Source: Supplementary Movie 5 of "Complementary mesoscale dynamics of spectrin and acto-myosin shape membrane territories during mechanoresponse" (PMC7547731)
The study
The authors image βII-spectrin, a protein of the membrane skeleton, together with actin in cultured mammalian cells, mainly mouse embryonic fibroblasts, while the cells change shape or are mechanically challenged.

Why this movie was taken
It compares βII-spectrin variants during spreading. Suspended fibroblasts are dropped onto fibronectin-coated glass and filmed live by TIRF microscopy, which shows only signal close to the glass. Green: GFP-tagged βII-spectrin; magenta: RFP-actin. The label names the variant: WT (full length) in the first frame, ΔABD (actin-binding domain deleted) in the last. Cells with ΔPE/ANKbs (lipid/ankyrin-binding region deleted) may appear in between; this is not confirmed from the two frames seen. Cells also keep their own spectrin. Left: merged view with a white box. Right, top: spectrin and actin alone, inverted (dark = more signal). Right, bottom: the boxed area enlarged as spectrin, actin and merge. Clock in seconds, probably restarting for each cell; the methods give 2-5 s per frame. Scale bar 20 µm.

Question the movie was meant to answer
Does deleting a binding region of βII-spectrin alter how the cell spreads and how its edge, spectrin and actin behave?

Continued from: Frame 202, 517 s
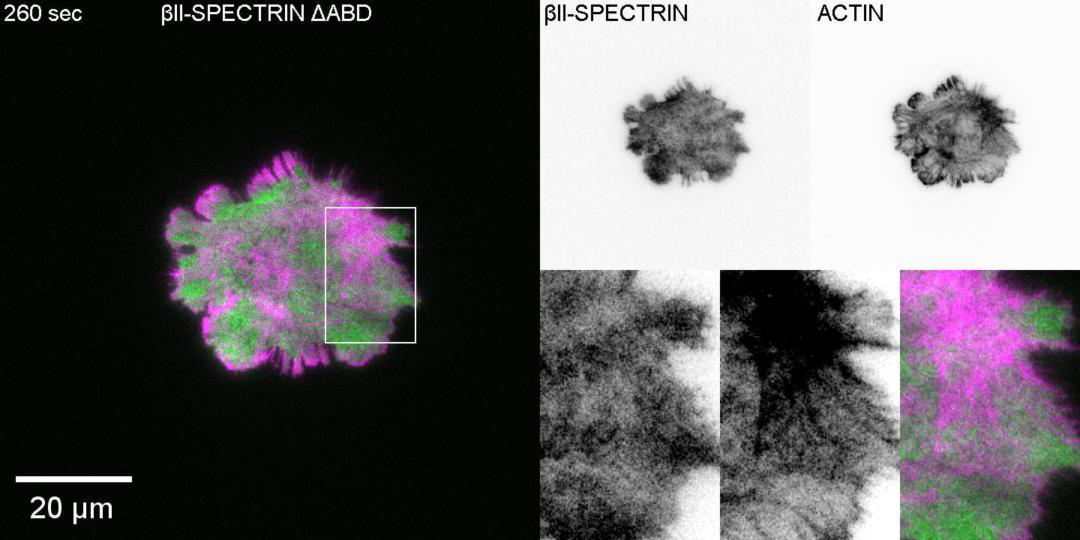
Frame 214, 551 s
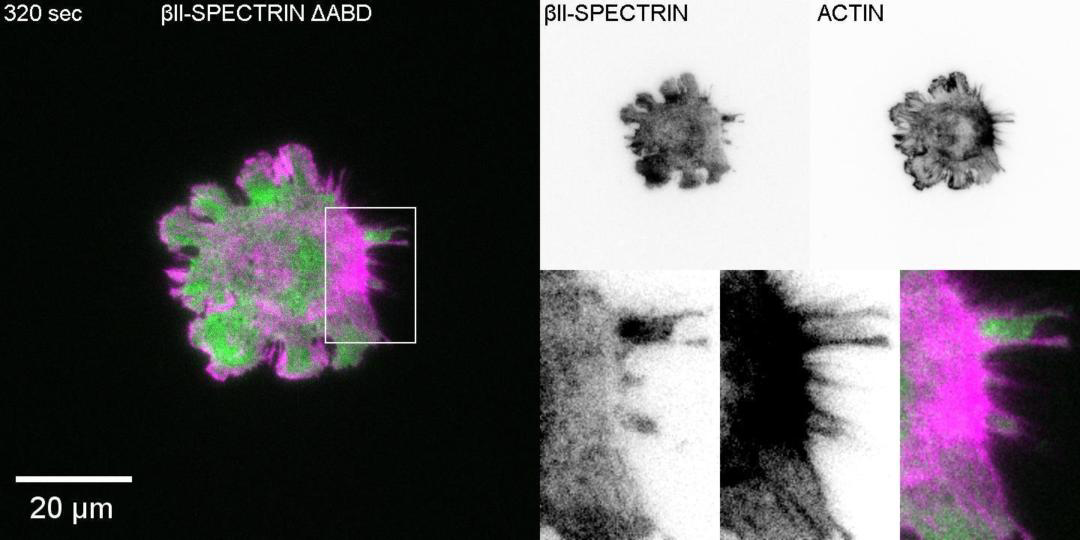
The ΔABD fibroblast is breaking symmetry, with one flank contracting while the rest of the margin pushes out lobes, so its contact area hardly changes. In the boxed flank, the actin focus spreads into a dense band along the edge, and most of that edge withdraws about 3-6 µm in 60 s, roughly 0.1 µm/s. The fibre tips beyond it barely move, which supports retraction fibres left on adhesions; myosin II probably drives the pull. Elsewhere the lobes gain only about 1-1.5 µm, with actin at their tips and clefts between them.

As the flank retreats, ΔABD spectrin does not gather with the actin. It falls by about a third in the band while actin rises, yet persists in shrinking membrane remnants between the fibres, where actin is weak; one becomes denser as it narrows. Spectrin probably stays with membrane while actin contracts away, or crowded actin excludes it. Losing the actin-binding domain is not clearly the cause: in a wild-type fibroblast (Supplementary Movie 1), full-length spectrin is also sparse where actin first condenses in a shrinking tail, though it later fills in there. Still no interior void opens.

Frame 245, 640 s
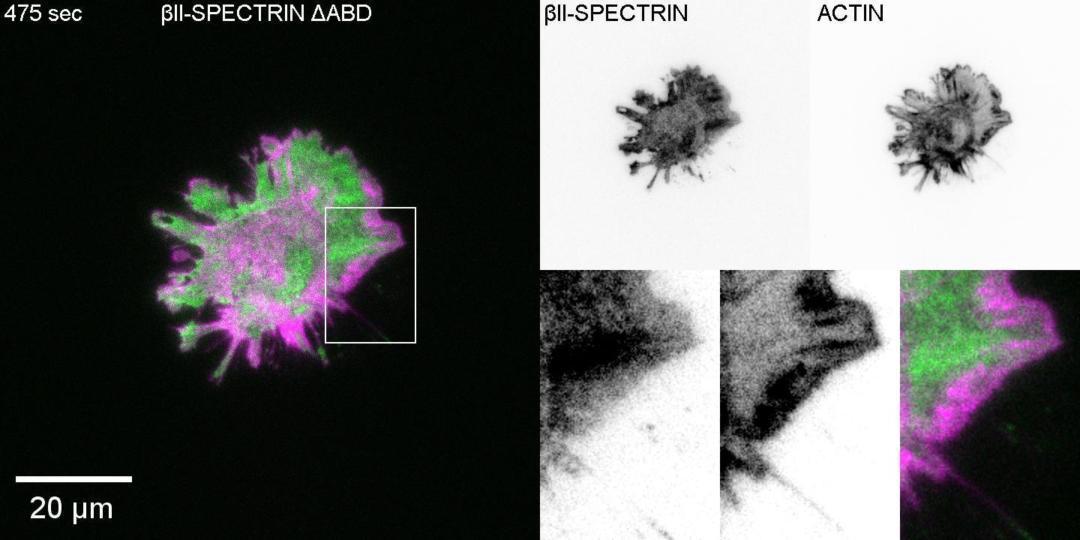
The ΔABD fibroblast redistributes its contact: the flank that had been contracting turns into a protrusive front, while contraction moves to the neighbouring and opposite margins. Its contact area stays near 1,400 µm², so gains and losses balance. This is not simple polarisation for migration, because the same cell in transmitted light (Supplementary Movie 6) draws its body into a compact dome over these minutes, leaving thin lobes and spikes around it. Until about 370 s on the clock the dense actin band still sheds thin fibres. It then disperses, and from about 395 s actin fills the space between the two longest fibres and builds a new rim. The edge there advances several micrometres by 475 s, nearly 0.1 µm/s, reaching the old fibre tips, which probably served as adhesive footholds. Actin also drives a broad fan beside it. Farther along, the flank keeps withdrawing, and lobes around the other side collapse into spikes between deepening clefts, probably through myosin II pulling.

ΔABD spectrin re-enters quickly. The remnant between the fibres rejoins the interior mesh, and spectrin fills the new front just behind actin, densest where actin is weak. So this variant readily follows advancing membrane yet still avoids dense actin here, consistent with membrane association, though passive filling or endogenous spectrin could explain it. No interior void opens.

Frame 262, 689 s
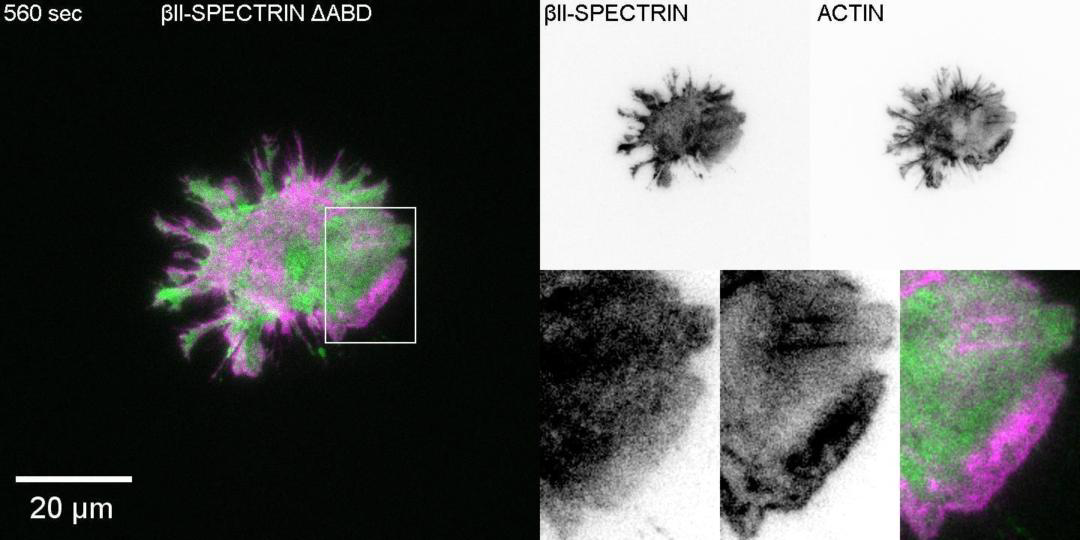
The ΔABD fibroblast consolidates a single front while contraction strips away most of the rest of its margin. In the boxed flank, the actin band beside the pointed tip advances about 5 µm in 85 s, roughly 0.06 µm/s. It broadens along the edge, reverses the neighbouring withdrawal and covers ground once occupied by a thin fibre, supporting fibres as adhesive footholds. The neighbouring fan does not last: its actin rim breaks up, and by 560 s clefts several micrometres deep separate spikes there. Myosin II probably drives this, but loss of protrusion would help.

At the tip itself, the actin rim fades from about 530 s and its radial bundles are left inside the cell. ΔABD spectrin then fills a blunt lobe right to the edge, while thinning through the still actin-rich band. So actin, rather than distance from the edge, best predicts where spectrin is sparse. Its dense streak evens out as the contact widens, suggesting the mesh redistributes. The interior stays intact.

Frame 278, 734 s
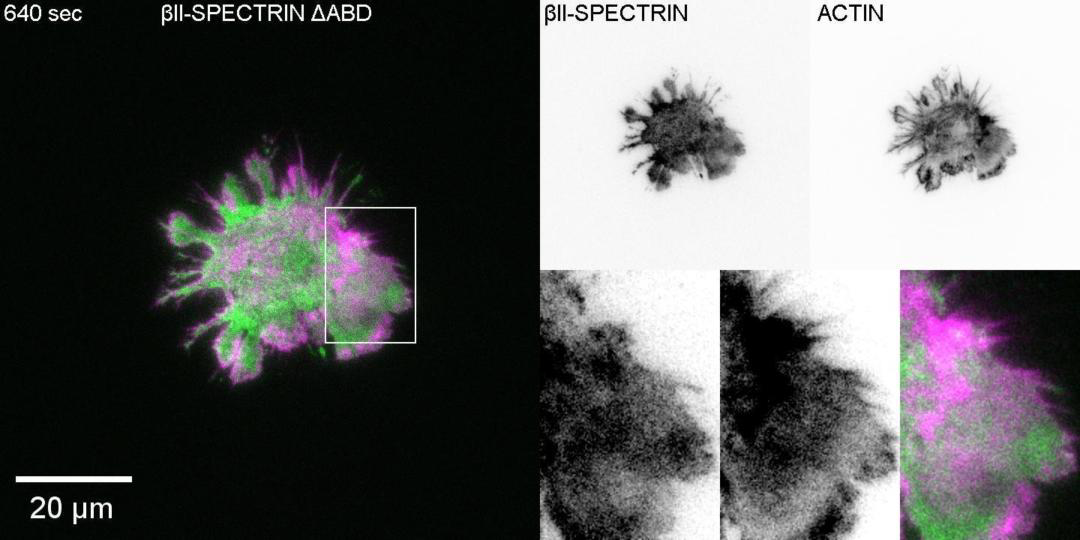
The ΔABD fibroblast's new front proves transient, as contraction pulls back the part that had already lost its actin rim. In the blunt lobe, the radial bundles left inside draw together from about 575 s into a dense focus at its base. The lobe retreats about 7 µm, speeding up from under 0.05 to about 0.14 µm/s, and leaves thin spikes. Actin gathering before the fast withdrawal fits myosin II pulling on an edge no longer supported by polymerisation, though weakening adhesion would help.

Beside it, the protruding actin band still advances a few micrometres but splits by 615 s and survives mainly farther along the edge. ΔABD spectrin becomes dense where the rim has faded, repeating the earlier sequence. It withdraws with the lobe without concentrating in proportion to actin at the focus, as spectrin in general tends to do around dense actin, so this does not single out the missing domain. Moderate actin and spectrin overlap elsewhere, so in this flank only dense actin goes with sparse spectrin.

On other margins, some spikes regrow small actin-edged lobes while spectrin fragments remain outside, probably stranded membrane. No interior void opens.

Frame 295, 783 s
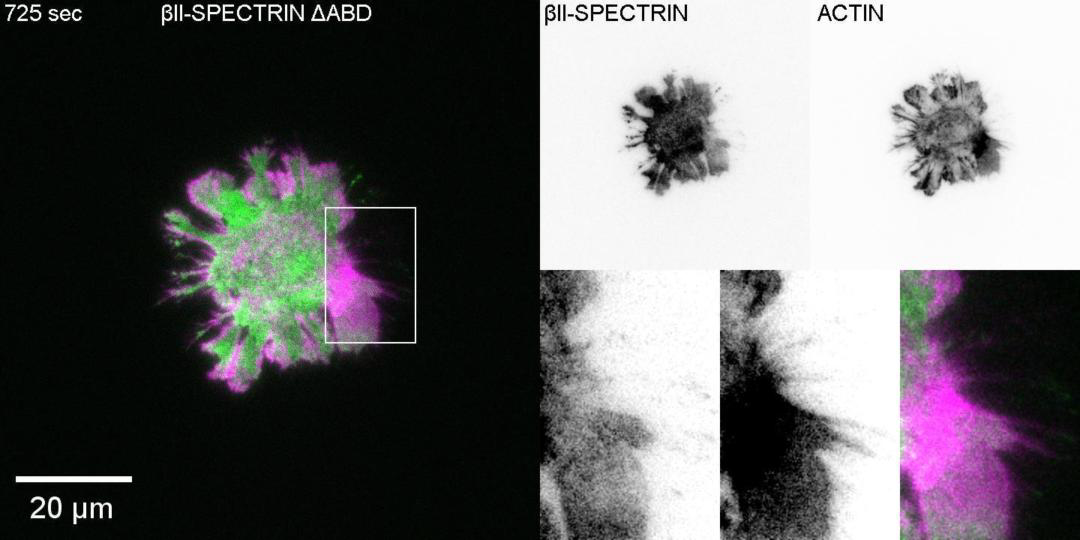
The ΔABD fibroblast's polarity flips again: the old front contracts while much of the opposite margin resumes protrusion. In the boxed lobe, the last actin rim is gone by about 670 s on the clock. The focus at its base spreads down the shrinking lobe, and the upper flank pulls in first, by about 5-6 µm overall. The tip barely moves until about 670 s, then retreats 4-5 µm at about 0.08 µm/s, leaving radiating fibres. Myosin II probably gathers the actin, with adhesions at the tip yielding late.

ΔABD spectrin thins over the focus by 655 s and later dims through most of the lobe, though actin there stays strong or increases. Membrane lifting should dim both, so this favours contraction without spectrin, or exclusion by dense actin. A denser spectrin patch persists near the tip, where actin is weaker.

Elsewhere, actin rebuilds spikes into broad, rimmed lobes with dense spectrin behind; a small one appears beside the contracting flank from about 695 s. A cleft separates the old lobe's base from its neighbour, but no rounded interior void opens.

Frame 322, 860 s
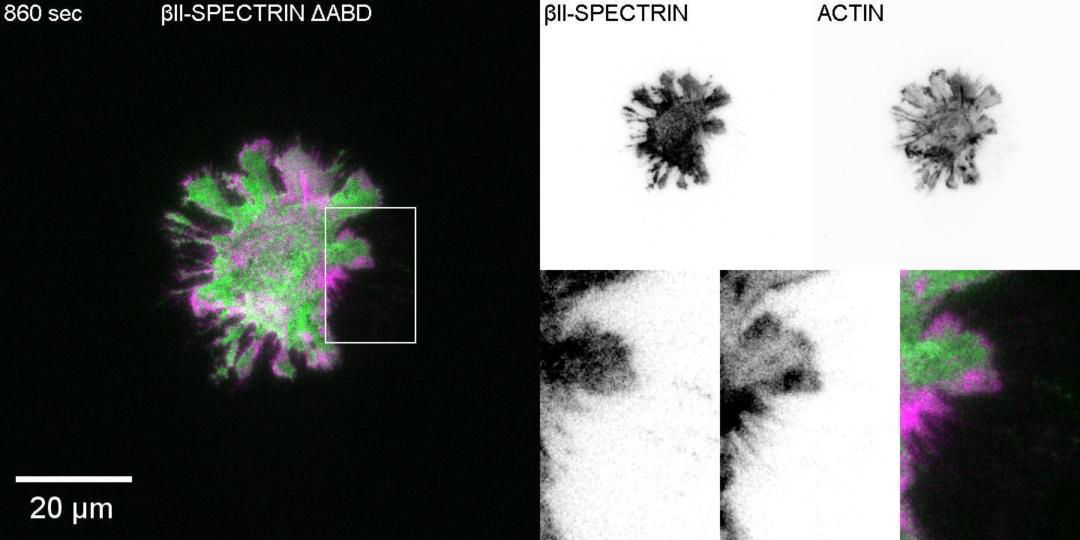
The ΔABD fibroblast finishes withdrawing the old lobe and starts a new, smaller one beside it, so protrusion and contraction alternate along the same flank. Most of the old lobe pulls in by about 8 µm before 815 s on the clock, near 0.1 µm/s, leaving thin fibres. Its actin focus becomes compact, then shrinks and frays, suggesting a spent contractile structure that is disassembling or leaving the glass.

ΔABD spectrin is nearly absent from this focus, yet persists in a patch near the tip until about 795 s, again consistent with separation of membrane-bound spectrin from contracting actin. The rule is not general: at the base of the lobes on a neighbouring flank, actin and spectrin both stay at about twice the cell's typical level. There the cortex may be thickening or settling closer to the glass, so this spectrin can occupy actin-rich cortex without its own actin-binding domain.

Next to the old lobe, a spiky actin bud at 745-770 s rounds into a lobe about 7 µm wide, advancing 4-5 µm but slowing after 795 s. Spectrin first occupies its base, then fills it almost to the edge by 860 s as actin breaks into clumps at its corners. The same order recurs: actin builds, then spectrin follows. On other margins, broad lobes split again along deepening clefts. One lobe dims over a few micrometres from about 765 s, probably lifting membrane, before that patch joins a cleft; no empty void opens in the cell's interior.

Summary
Spreading fibroblasts extend their edge by actin polymerisation, while the spectrin mesh generally occupies the cortex behind. Times are movie labels. The WT cell spreads fast until about 70 s, at roughly 0.1-0.2 µm/s, then slows. Its rim becomes scalloped and spectrin catches up. A gap beside folded cortex grows to 17-20 µm by about 140 s, then halts as actin tongues enter it (177 s). The ΔPE cell (237-306 s) advances at least as fast, but its indented, spectrin-rich margin opens abruptly, the main void growing from 7 to 24 µm in 16 s; spectrin clears slightly before actin, within the likely delay between exposures. The ΔABD cell (369-860 s) spreads slowly, merges two contact patches, repairs breaks in its front and levels off near 1,400 µm². From about 500 s it alternates protrusion with withdrawal, and transmitted light of the same cell (Supplementary Movie 6) shows its body rounding up. Actin gathers into cables and foci, probably through myosin II, while spectrin usually thins there and persists in actin-poor membrane. Lobes form, fill with spectrin and retract, leaving fibres; no interior void opens.

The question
Only partly. All three cells build actin fronts with spectrin mainly behind (0, 237 and 369 s), so neither deletion blocks early spreading or spectrin's following of the edge here. The ΔPE cell opens fastest (277-306 s), which could mean that lipid/ankyrin attachment helps keep the cortex intact. But the WT cell also opened large gaps, and the authors' title cards announce cracks for all three variants. ΔABD spectrin separates from dense actin (517, 551, 689 and 783 s), yet full-length spectrin does so too, between stress fibres (PMC11231315) and in a retracting WT tail (Supplementary Movie 1), so this is not evidence of a mutant defect. The clearest possible ΔABD effect is the unstable edge with body rounding: other ΔABD cells in Supplementary Movie 6 also collapse, whereas one WT cell in Supplementary Movie 1 stays broadly spread for 637 s. Another ΔABD cell there opens large voids, so their absence here is not a property of the variant. One cell per variant, unequal recording lengths, different starting shapes and endogenous spectrin prevent firm attribution, and TIRF alone cannot separate tearing from lifting.

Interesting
ΔABD spectrin repeatedly fills lobes where the actin rim has faded, sometimes just before withdrawal (689-734 s). In the WT tail of Supplementary Movie 1, spectrin is sparse at first where actin condenses, then fills in as the tail shortens. ΔABD spectrin stays out of one focus until it frays (783-860 s) but overlaps dense actin at a neighbouring flank. Whether re-entry into contracting actin needs the actin-binding domain is open. Measure spectrin and actin through matched retractions in WT and ΔABD cells, with myosin II inhibited or not.

The ΔPE void opens fast then slows, with a smooth wall and fragments left behind (277-306 s); its wall along the flank stops before actin spikes appear there, while actin tongues enter the WT gap (177 s). This could be tension release followed by actin-driven repair, resembling transcellular tunnels (PMC5490010). The kinetics are moderately convincing, true rupture is not. In the other ΔABD cell, transmitted light shows taut sheet edges as its voids enlarge, so the sheet itself can withdraw. Image a membrane dye with fast, simultaneous channels, and alter tension osmotically.

The ΔABD cell regrows between fibres left by earlier retraction, reaching their tips (640-689 s). Old adhesions may guide new protrusion. Confidence is moderate for this one flank. Label paxillin and ask whether new fronts favour fibres over bare fibronectin, or sever fibres by laser.

